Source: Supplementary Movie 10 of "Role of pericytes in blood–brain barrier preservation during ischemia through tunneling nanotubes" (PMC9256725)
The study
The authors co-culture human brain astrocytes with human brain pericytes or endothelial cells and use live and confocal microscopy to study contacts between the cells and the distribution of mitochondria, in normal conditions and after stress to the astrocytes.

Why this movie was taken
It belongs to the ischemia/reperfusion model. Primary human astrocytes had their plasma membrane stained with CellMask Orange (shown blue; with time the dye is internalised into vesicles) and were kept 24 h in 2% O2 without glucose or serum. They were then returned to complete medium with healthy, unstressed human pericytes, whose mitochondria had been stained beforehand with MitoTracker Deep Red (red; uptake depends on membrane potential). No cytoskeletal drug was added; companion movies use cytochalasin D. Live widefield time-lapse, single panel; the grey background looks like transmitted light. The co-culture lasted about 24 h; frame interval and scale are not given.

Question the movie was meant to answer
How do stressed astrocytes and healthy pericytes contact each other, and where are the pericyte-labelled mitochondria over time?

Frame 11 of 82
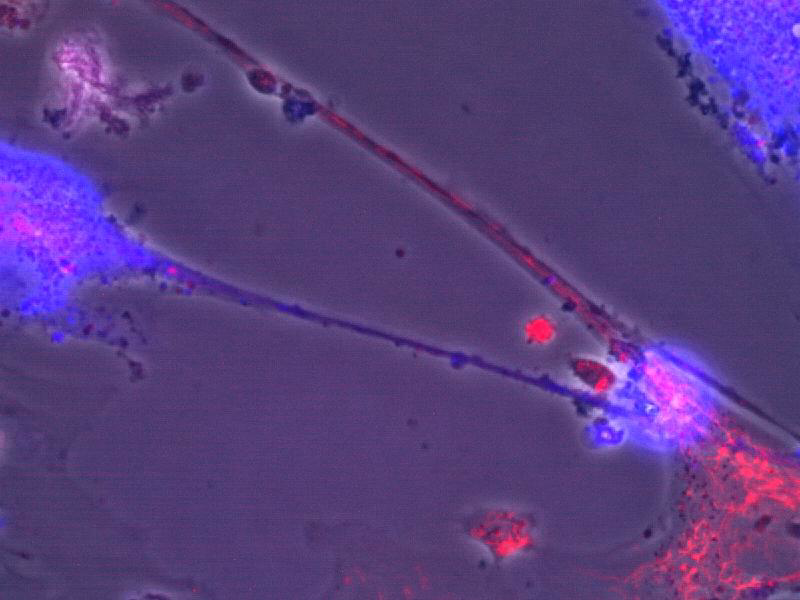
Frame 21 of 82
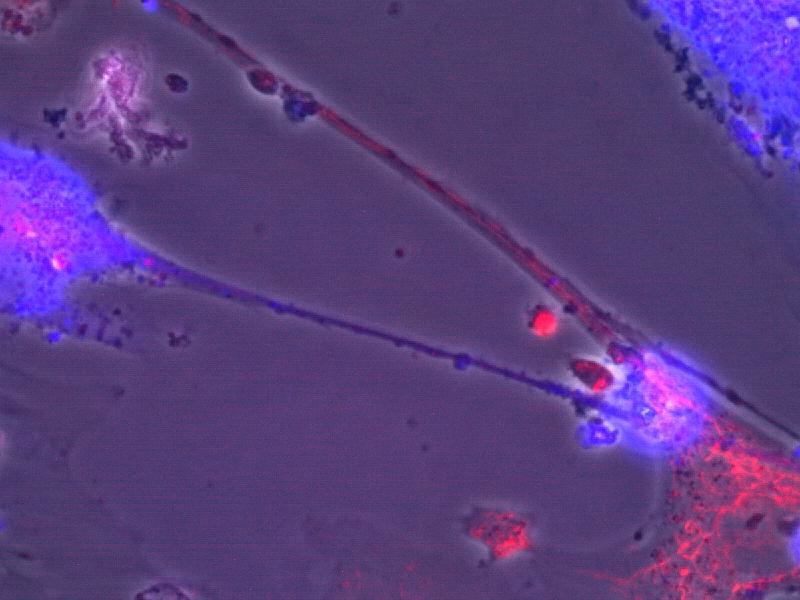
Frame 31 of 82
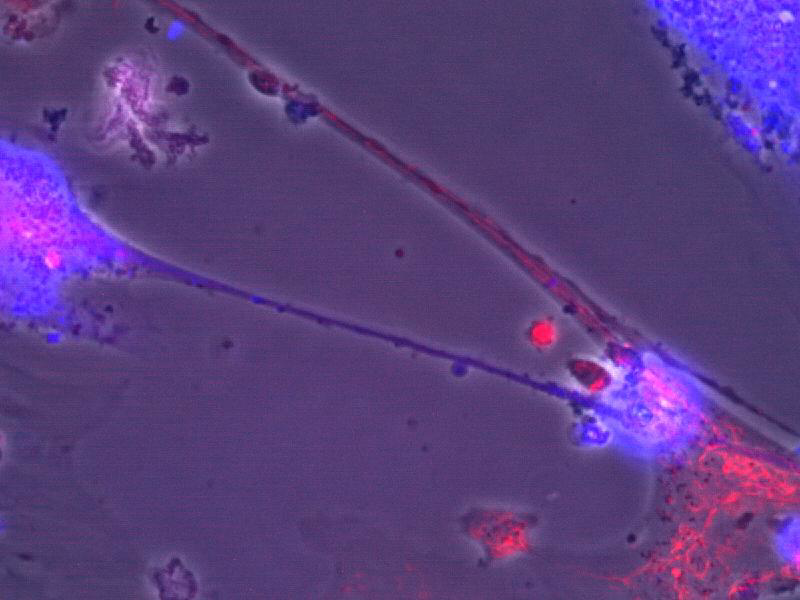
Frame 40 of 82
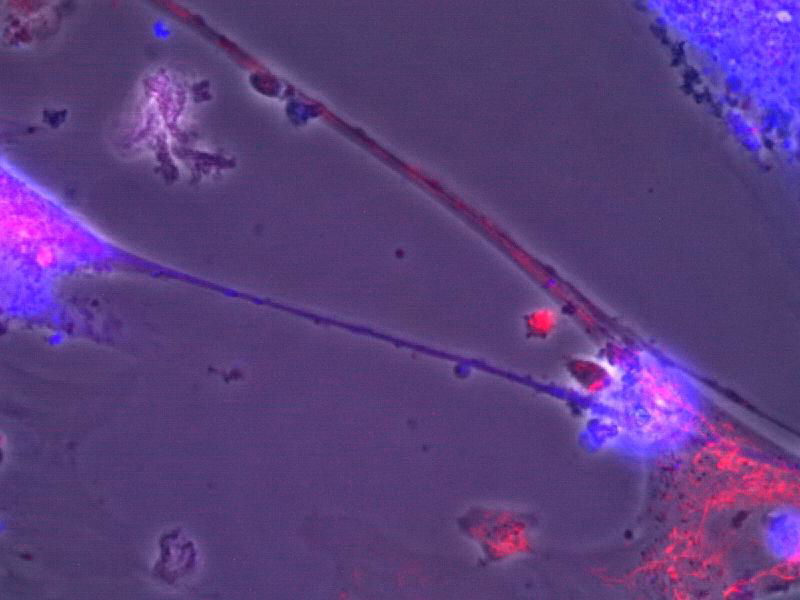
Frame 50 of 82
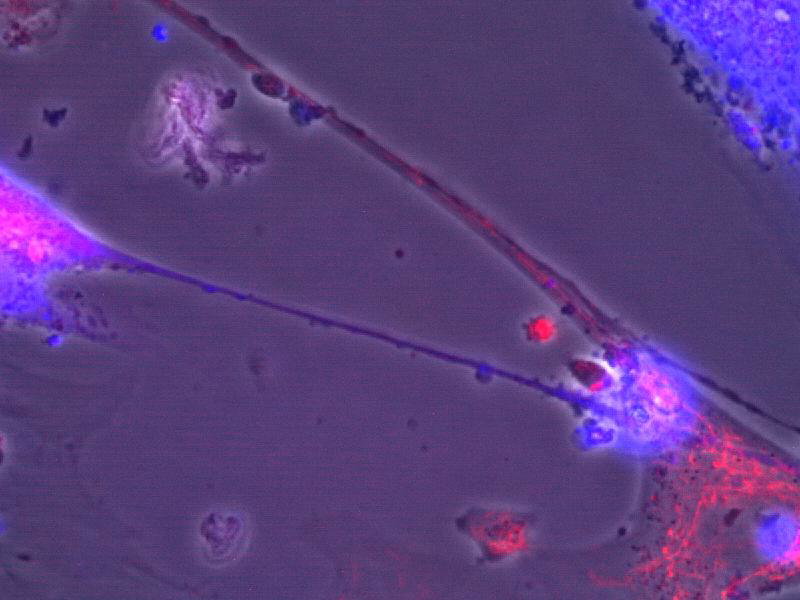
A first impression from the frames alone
A compact MitoTracker structure appears first, and the diffuse signal strengthens around it later. Seen: a bright point appears in the astrocyte body at about frames 10-12, becomes a crescent by 14-21 and a rounded body by 23-40, then loses contrast as diffuse MitoTracker spreads through the body and neck. Some diffuse signal is present from frame 1. Inference: this order fits material collected in a phagosome or lysosome that then releases dye, or a swollen mitochondrion whose dye redistributes. It fits less well with separate intact mitochondria arriving one by one. A structure rising from another focal plane and crowding of label in a thickening cell remain possible. The structure could be an intermediate that shows how the label entered and what became of it.

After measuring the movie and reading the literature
Dye-filled spot lights up before astrocyte reddens
In one stressed astrocyte, one small granule lights up with mitochondrial dye in about half a minute, shortly before the cell body turns redder, but the granule holds far too little measured light to be the evident source of that later rise.

This report concerns one spot in one astrocyte. What the spot is could not be tested: there is no z-stack, no lysosomal dye and no genetic marker.

The first reader saw a compact MitoTracker body form and the diffuse signal strengthen afterwards. Both are in the pixels. After removing the phase image from red, the spot's contrast is flat in frames 1-7, then rises about fourfold by frames 14-16. It is the only new compact object my search found; the other hits were an older particle moving. It half-rises at frame 11, the surrounding cytoplasm at frames 18-22. The paper's figure gives minutes for three frames, so one frame is about 4 s by visual matching and the lead about 20-45 s.

A phase-dark granule sits at that site from frame 1, and the red builds on it; a phase-bright sliver appears alongside. The particle the authors mark as a transferred mitochondrion is a different object, still in the neck when the spot is bright.

The proposed reading, a phagosome or lysosome releasing dye, does not fit the light budget. The spot contains about 12,000 units above its surround; the rest of the visible cell gains about 230,000 while its visible area shrinks. From frames 19-22 to 31-34 the cell gains 83,000 and the spot loses nothing measurable. Three measurements lean the other way. The spot dips by about a quarter between frames 16 and 19-22 as the cell brightens, though 15-20 times too little. The near ring brightens before the far annulus. A movie 11 astrocyte brightens while a spot in it fades. Dequenching or clipped light could also hide a release, so the idea keeps about 12%.

The diffuse rise covers the whole body and is strongest to the left later. A tracked patch shrinks to 57% of its area, explaining about half of its gain on a log scale. The remaining source is untested. A neighbouring astrocyte and the pericyte do not brighten. Focus change is the strongest rival for the spot, because a second phase-bright body appears at the same moment.

The full sequence was seen in 0 of 4 other movies, two measured and two only viewed. Compact red bodies also occur in one astrocyte treated with cytochalasin D.

The paper prints the spot without comment. That MitoTracker can pass between cells without mitochondria is known. Only the order is left as new, in one cell.

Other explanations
Focus or height change bringing an existing red body into view (about 25%). For: two phase-bright bodies appear together at frames 10-12, and body texture sharpness rises from 5.2 to 6.7 over frames 11-21 while the pericyte's falls; the cell is contracting. Against: a dark granule at the same site is sharp from frame 1, and light around the spot rises rather than falls (ring 28 to 52). A strongly defocused source is not excluded.
Phagosome or lysosome releasing dye (about 12%). For: spot first, near ring next, far annulus last; a transient spot loss at about frames 16-22; a fading spot in a brightening movie 11 cell. Against: from frames 19-22 to 31-34 the spot loses nothing measurable while the cell gains 83,000, and the overall rise is about 19 times the spot's content. Dequenching and clipped pixels are the loopholes.
Swollen or rounded mitochondrion, including light-induced depolarisation and dye redistribution (about 10%). For: potential-dependent dye, repeated illumination, stressed cell; in movie 14 red networks become blurred over 21 min, though focus may drift. Against: the spot brightens before the rise and sits on a granule already dark at frame 1. Illumination was not varied, so this is untested.
Pericyte mitochondrion newly delivered to that site: unlikely. The particle marked by the authors moves down the neck, fades (contrast 90 to 25 by frame 34) and is not the spot.
Codec or display artefact: unlikely for the spot, which persists for more than 60 frames; clipping does explain much of its late fading.

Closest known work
Nearest opened: PMC13030966: MitoTracker, including Deep Red, labels neighbouring neurons within minutes without transfer of GFP-tagged mitochondria. Same: rapid dye gain in a recipient cell, dye not equal to organelle. Differs: astrocyte to neuron, dye goes into recipient mitochondria, no granule-first order in the passages read.
PMC10917768 (opened): MitoTracker Red transfers by contact, persists under cytochalasin D, and may accumulate in other membrane compartments including lysosomes. Differs: other cells, no single-granule time course in the passages read.
PMC13578765, PMC13340441, PMC13655360 (abstract openings only): mitophagy, trans-mitophagy or endolysosomal retention of donor mitochondria. They resemble the first reader's idea, which this movie does not support.
PMC10336010 (abstract only): megamitochondria in hypoxia that engulf lysosomes; a lead only.
Left as new: the order, one granule before the cell body by 20-45 s, in 1 cell.

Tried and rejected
Pure phase brightness: rejected; a phase-bright sliver is present, but the red remains after subtracting the phase image and its centre is phase-dark in frames 10-22. Global gain or exposure: rejected; neighbouring astrocyte and pericyte do not rise. Simple crowding as the full account of the diffuse rise: insufficient, 3.4-fold against 1.75-fold. First spot track drifted off after about frame 53 and was replaced. Blue as thickness control: failed, clipped in about half or more of the patch. Frames 1-4 show background settling; the timing baseline is frames 4-7. First script failed on a missing module.

